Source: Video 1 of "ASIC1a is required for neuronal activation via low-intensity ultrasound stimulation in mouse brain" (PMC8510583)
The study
The authors apply low-intensity ultrasound to mouse brain and to cultured cells, and test which mechanically sensitive ion channels might take part in any neuronal response. For cultured cells, a glass micropipette attached to a 1 MHz transducer guides the ultrasound to the cells, its tip about 20 µm above them. Changing input voltage and duty factor (the fraction of time the ultrasound is on) changes the balance between pressure, which compresses cells, and acoustic streaming, a fluid flow that shears them.

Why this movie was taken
It tests one extreme setting, 2000 mVpp at 0.05% duty factor, meant to give predominantly ultrasound pressure. The cells are primary cortical neurons from neonatal mice, loaded with a calcium dye (probably Oregon Green 488 BAPTA-1; the caption does not name it), shown in grey; brighter means more calcium. Single panel, widefield fluorescence. A dashed outline of the micropipette tip appears when the ultrasound is switched on. Frame interval and scale are not given; in the matching graph the stimulus lasts 3 s.

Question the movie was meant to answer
What, if anything, happens to neuronal calcium signal during and after this type of ultrasound?

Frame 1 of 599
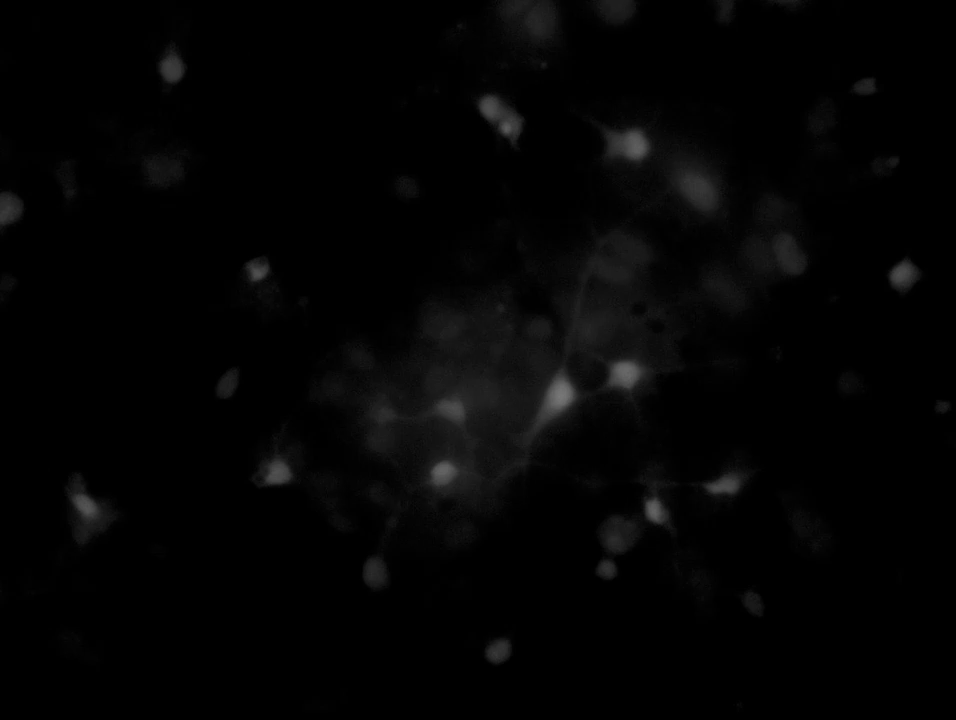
Cortical neurons from neonatal mice have regrown processes in this culture and are probably at rest, each holding its cytosolic calcium low. A spindle-shaped neuron near the centre extends a long, thin process from one end of its soma and a thicker one from the other, and neighbouring multipolar cells send out finer neurites that may connect them. The broad, faint cells around and beneath them are probably astrocytes or out-of-focus neurons, though no marker here identifies cell type.

In neurons generally, pumps and exchangers keep free calcium near 100 nM, about ten-thousand-fold below the level outside. Opening a calcium-permeable channel therefore lets calcium rush in. Depolarization can add to this through voltage-gated channels and NMDA receptors, and internal stores can release more. The experiment asks whether ultrasound that mainly compresses the cells, with little shearing flow, can trigger any of these routes, perhaps by way of mechanically sensitive channels.

No pipette outline is present, so this is the pre-stimulus baseline. The somata are moderately bright and the thin neurites barely visible. Because the dye is read at a single intensity, differences between cells may reflect dye loading and thickness as much as calcium; the informative measure will be each cell's change over time, and one frame cannot exclude spontaneous firing.

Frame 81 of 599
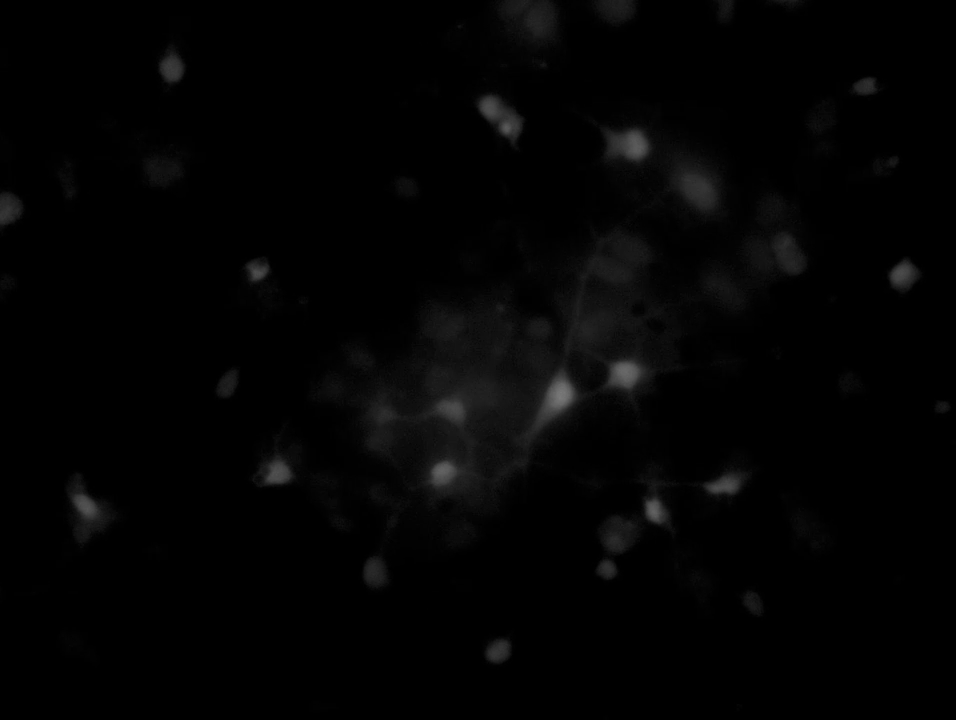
Most neurons stay at rest, but one small cell at the periphery of the field, far from the spindle neuron, raises its calcium on its own. Its signal climbs by about a third to 40% between roughly frames 46 and 75, then begins to fall, while the spindle cell, its multipolar neighbours and the pale cells beneath show no such rise. A change confined to one sharply defined cell, without a shift in position, is hard to explain by focus or illumination, so a spontaneous calcium event is likely. No marker says whether this cell is a neuron or a glial cell.

The other somata lose only about 1–2% of their signal and the haze around the cluster loses more. Gradual dye bleaching is the simplest explanation, and there is no sign of outgrowth in the fine neurite running toward the out-of-focus oval cell.

No pipette outline has appeared, so this is still pre-stimulus. The baseline is therefore quiet at the level of the network but not silent in every cell: a lone rise later need not be caused by ultrasound, whereas a rise shared by many cells soon after onset would be hard to put down to such activity.

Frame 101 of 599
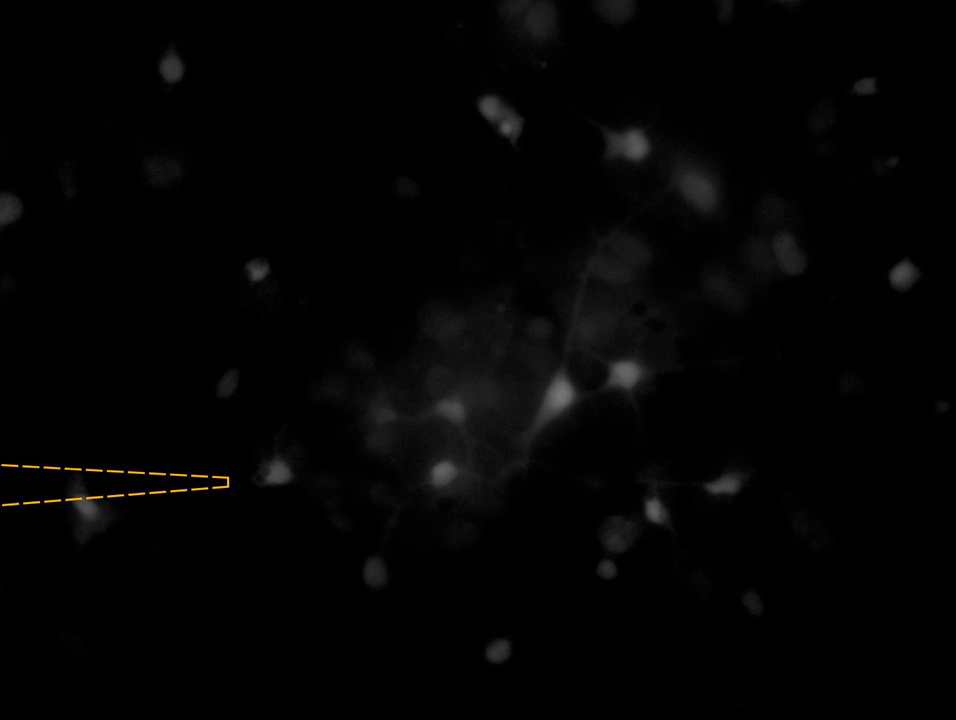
Ultrasound has just come on, and the neurons have not yet raised their calcium visibly. The pipette outline, present for only two frames, ends beside a small multipolar cell, whose soma is no brighter than just before. The spindle neuron and its neighbours farther from the tip are about 1–2% dimmer than 20 frames earlier, in line with slow bleaching, and the cell under the pipette shaft keeps its brightness. The small peripheral cell that was active before onset is still recovering, its signal having dropped by about 8%, so its decay belongs to the earlier event and not to the stimulus.

This does not show that the cells are insensitive. In other systems, mechanically gated channels open within milliseconds of membrane deformation, but in cultured cortical neurons focused ultrasound produced a gradual calcium build-up that other channels then amplified (PMC8789820). The first calcium entering may therefore be too little for a whole-soma dye signal, and the stimulus has acted only briefly.

The somata and neurites also hold their positions, so no strong flow is evident, though attached cells could feel shear without moving.

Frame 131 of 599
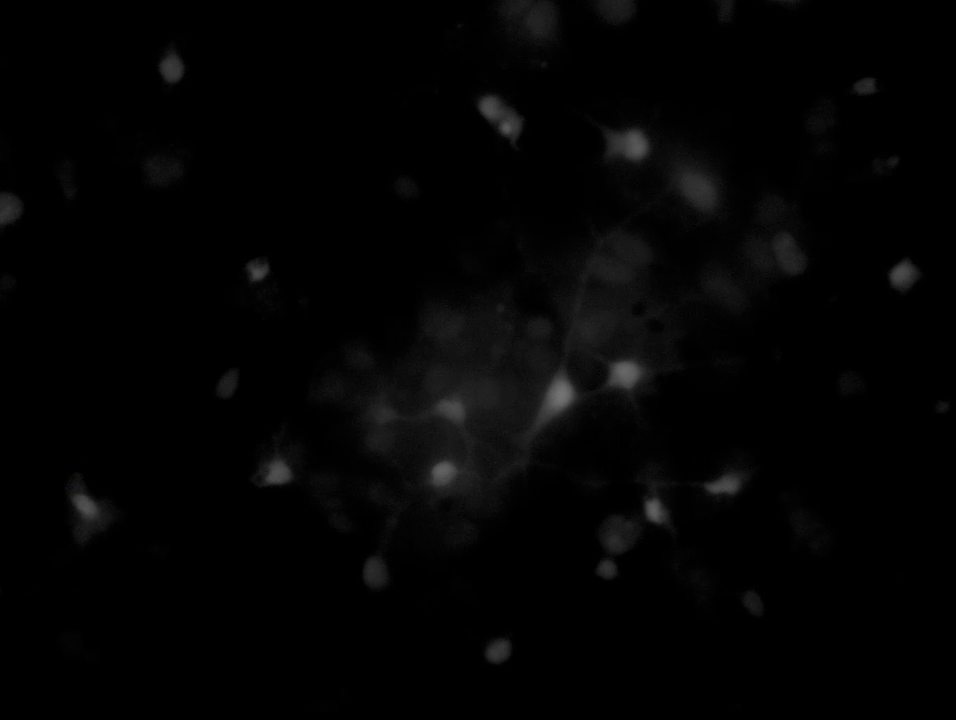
The neurons have gone through the whole stimulus without a clear calcium transient, although the slow fading seen before it pauses and slightly reverses. The small cell at the tip and several cells of the nearby and lower cluster become about 4–7% brighter, the round soma and the spindle cell's bright neighbour about 1%, while the spindle neuron and the cells at the far side of the cluster do not rise. The outline lasts 30 frames, so if it spans the 3 s stimulus, frames are 0.1 s apart.

The small lift could be a weak calcium increase in many cells. However, bright somata, pale cells and haze gain roughly the same absolute amount of light, which fits a rise in diffuse background better than calcium multiplying each cell's own dye signal. With a streaming-rich setting (700 mVpp, 20% duty), other neurons in this study brightened abruptly, typically by about half and in one cell about sixfold; nothing similar happens here.

One possible reason is mechanical: at 1 MHz the wavelength in water is about 1.5 mm, so pressure squeezes a cell almost evenly and should stretch its membrane little. At 0.05% duty, ultrasound is on for only about 1.5 ms in 3 s, leaving little drive for streaming. A delayed response remains possible.

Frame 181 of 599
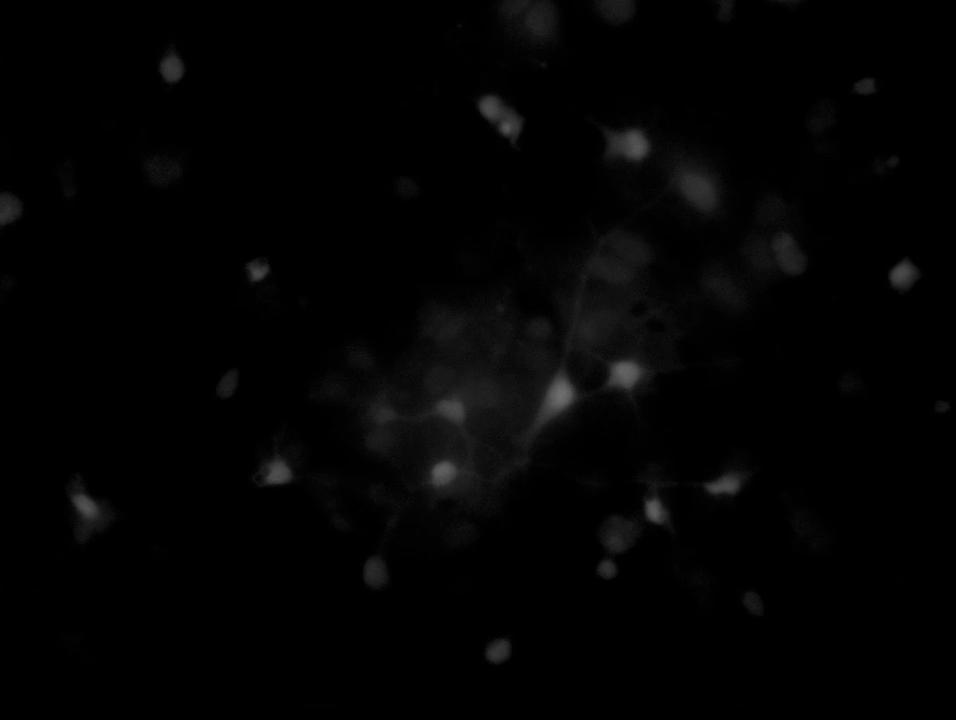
The neurons show no strong delayed response after the ultrasound ends. The slight brightening that accompanied the stimulus lingers for a second or two and then fades: by now the bright neighbour, the round soma and the small cell where the tip had been have lost about 2–4%, and the spindle cell about 6%. No wave spreads through the fainter cells beneath. At about 0.1 s per frame, this adds roughly 5 s.

One very dim cell at the far edge of the field, opposite the pipette, brightens by about 30% some 2–3 s after the stimulus. It only returns to the level it had before ultrasound and no cell between it and the tip follows, so a spontaneous fluctuation is more likely than a relayed response.

This weakens the slower routes. In other cultures, store release through IP3 receptors, or ATP released by mechanically disturbed astrocytes, typically raises calcium within seconds. The pulse also probably did not tear membranes: a leaky cell would flood with calcium and brighten, then perhaps lose dye abruptly, and no cell near the tip does.

Brief or subthreshold depolarization could still escape this dye, and the movie does not show whether these particular neurons could respond to a more shearing stimulus.

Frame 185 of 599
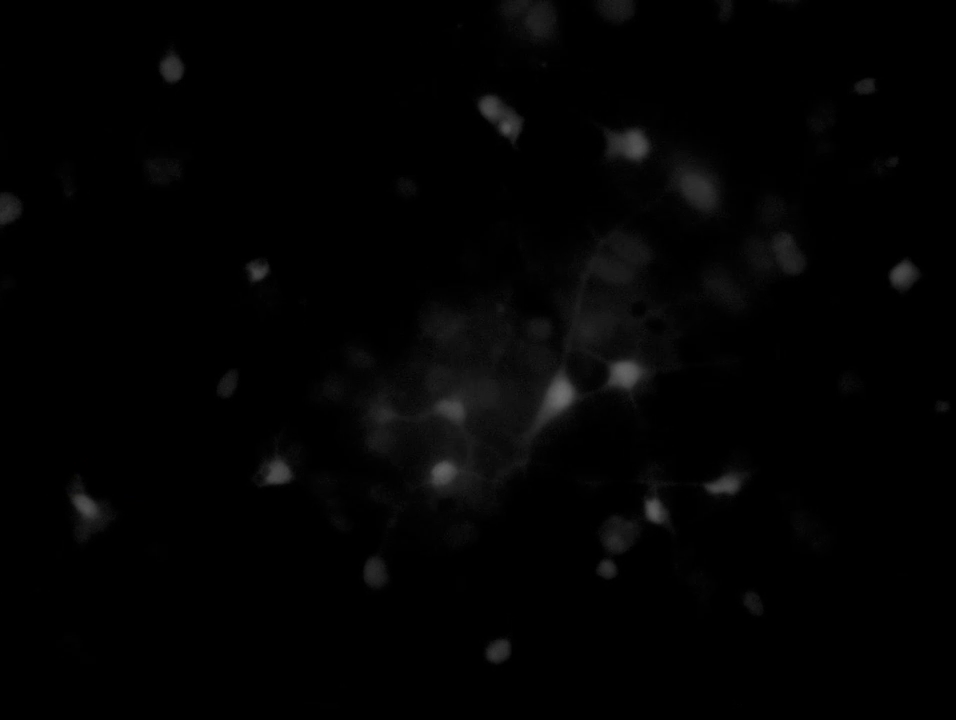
The neurons show no calcium event over these four frames. The spindle cell, its bright neighbour, the round soma in the cluster and the small cell where the pipette tip had been each lose about 1–2%, and the haze and pale cells lose more. All of this happens together in one step, so it is a video refresh revealing accumulated bleaching and not calcium leaving every cell at once, nor retraction of the processes.

If the estimate of 0.1 s per frame holds, only about 0.4 s has passed. That is long enough to catch the rising phase of a synchronized network burst, which in other cortical cultures lifts many somata within a few hundred milliseconds, but too short to add much against slower store release or glial signalling. The absence of a response is therefore extended only slightly.

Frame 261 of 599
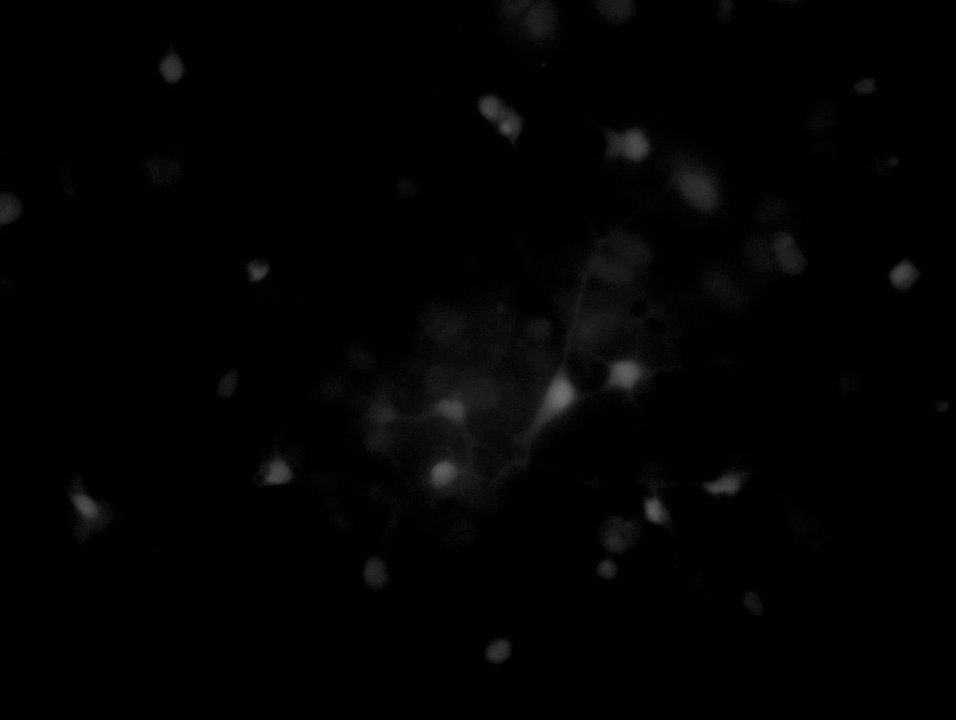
The neurons still show no strong calcium response, well after the ultrasound ended. The bright neighbour, the round soma in the cluster and the small cell where the tip had been lose about 2–5%, with the haze and finest neurites fading further, as expected for gradual bleaching. The spindle cell departs slightly from this trend: it brightens by about 7% until roughly frame 225, then falls back. A weak calcium fluctuation in that neuron is possible, but a change this small is close to what a slight focus shift or video refresh could produce.

If the estimate of about 0.1 s per frame holds, roughly 13 s have now passed since the stimulus. Glial calcium waves in culture travel at about 9–23 µm/s (PMC5640625), so one started near the tip would probably have reached nearby cells by now; a slow relay therefore looks less likely. The cells also show no late calcium overload or abrupt dye loss, which argues against delayed membrane damage. No synchronized burst appears either, so this may be a sparsely connected or immature network, poorly able to amplify a weak response in a few cells.

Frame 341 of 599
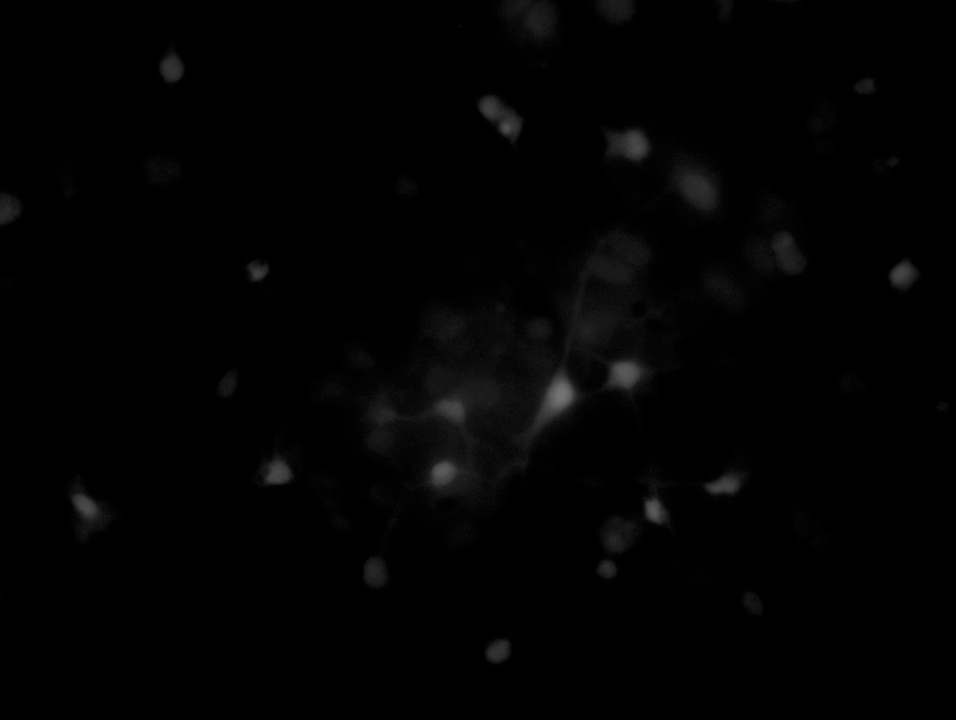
One cell now raises its calcium abruptly, while the rest of the group does not. What looked like a single oval cell to the side of the cluster proves to be two abutting cells: at about frame 275 one of them brightens by about 20% within less than a second and then declines slowly, while its partner stays unchanged and their outlines do not move. A fast rise with a slow decay, confined to one cell, fits a calcium transient better than focus or a change of shape.

If frames are about 0.1 s apart, the event begins about 15 s after the stimulus. It is far from the pipette tip and no neighbour follows, so it is probably spontaneous. It also shows that the dye and recording can report a modest rise in a single cell.

The spindle neuron brightens slowly, by about 6–7%, while its bright neighbour fades by about 4% and the round soma and the cell at the tip site by about 2%. A weak calcium rise in that neuron is plausible but not certain. A dim cell at the far edge fades strongly, perhaps losing calcium or dye. The other cells remain attached and in place, and no wave crosses the group.

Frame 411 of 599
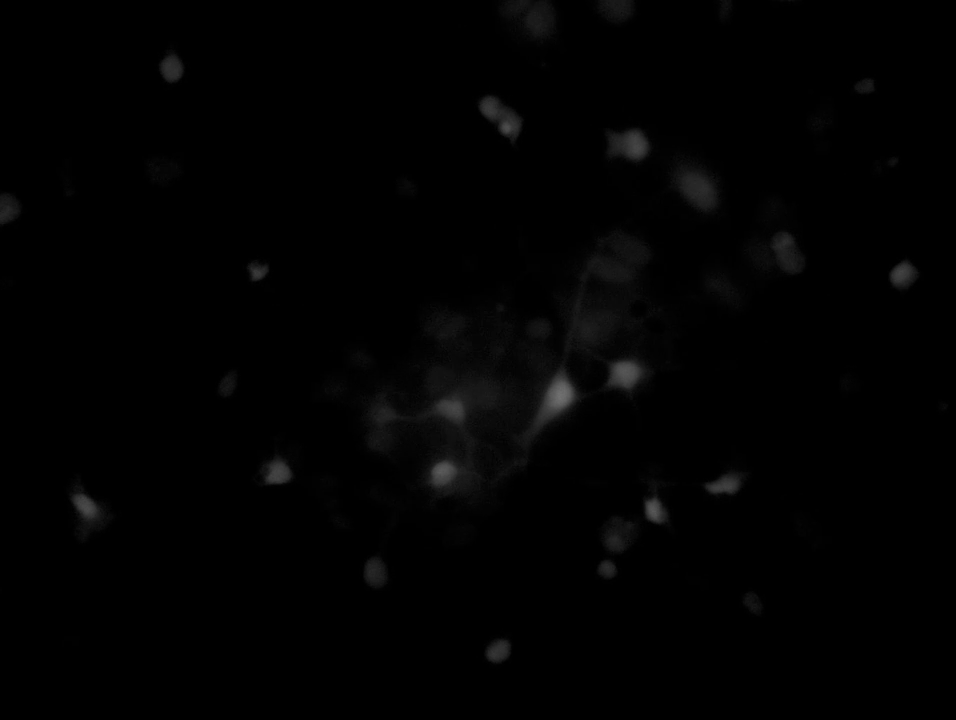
The neurons show no new calcium rise, about 28 s past the stimulus if frames are roughly 0.1 s apart. The spindle cell, its bright neighbour, the round soma in the cluster and the small cell where the pipette tip had been all fade, by about 4–9%, and their main processes stay in place. The member of the abutting pair that became active earlier is the exception: it stays bright while its partner fades by about 9%, so its calcium probably remains raised.

The faintest structures dim most, including the pale peripheral cells and the fine neurite leading to the elongated cell on the far side of the cluster. The loss is shared by cells across the field and not centred on the tip site, so bleaching of the dye explains it better than calcium extrusion or neurite retraction. Slow bleaching could hide a small, sustained calcium rise, but it would not hide a large transient with a fast onset. The record therefore argues most strongly against a strong response, and less against a weak, lasting one.

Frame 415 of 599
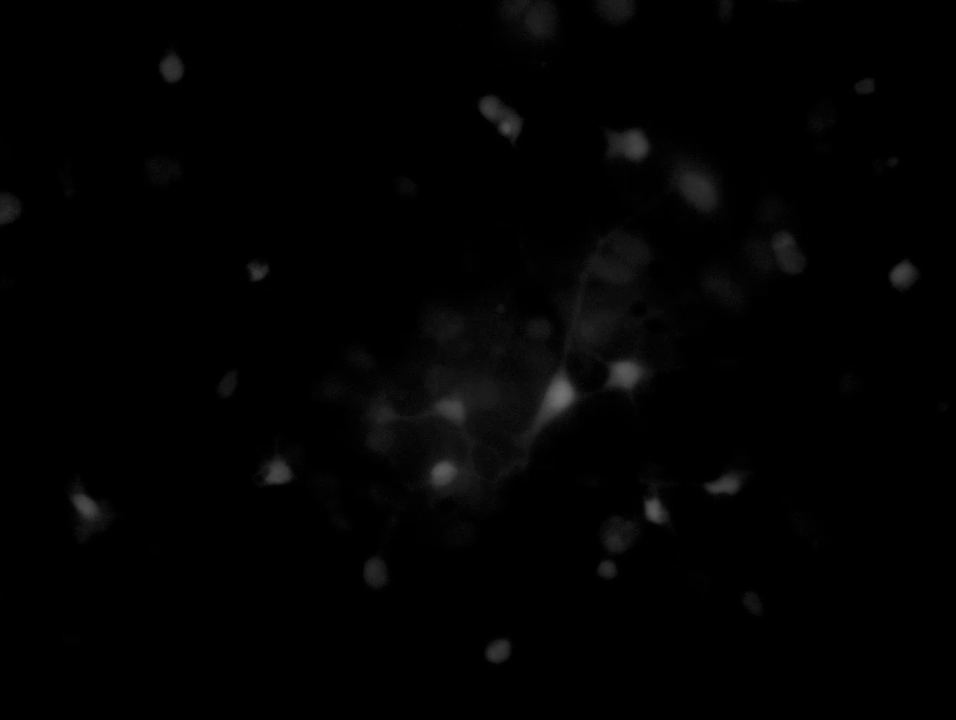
The neurons show no calcium event over these four frames, about 0.4 s if the earlier estimate holds. The spindle cell, its bright neighbour, the round soma in the cluster and the small cell where the pipette tip had been do brighten by about 2–5%, but so do the pale cells, the haze and the fine neurite leading to the elongated cell on the far side of the cluster, all in a single step.

Calcium entering through channels would not be expected to lift every cell, bright and pale, near and far, between two successive frames, so a refresh of the compressed video is the likelier cause. Small changes shared by the whole field in this way cannot be read as calcium in either direction. This single step also does not undo the slow fading, because every one of these somata remains dimmer than it was before the stimulus.

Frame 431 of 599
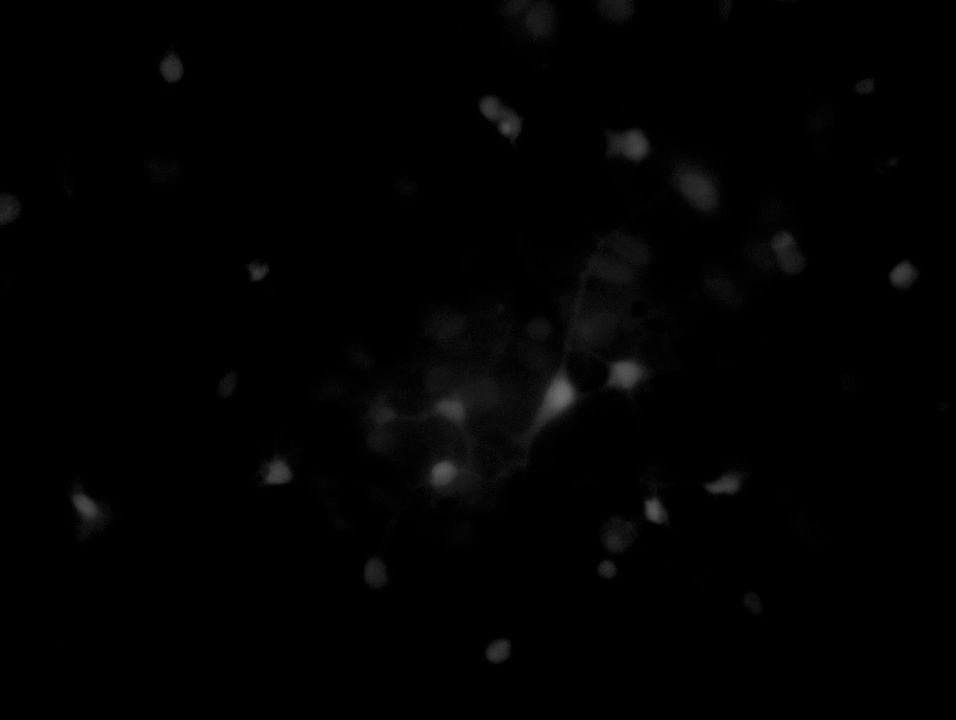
The neurons show no burst. Over these 16 frames, roughly 1.6 s if the earlier estimate holds, the spindle cell, its bright neighbour, the round soma in the cluster and the small cell where the pipette tip had been drop back by about 3–4% in small shared steps, undoing the step up just before. The pale cells and finest neurites fade with them, which again fits the video refresh and not calcium clearance. In other cultures a dye of this kind usually takes a second or so to recover after a burst of action potentials, so a strong burst here should have left a rise of its own in particular cells; single spikes could still be missed.

The active member of the abutting pair does not drop with the others: it holds its signal while its partner loses about 10%. Its calcium may be rising slightly again, though the difference is small. At about 30 s past the stimulus, the interval adds little about ultrasound itself.

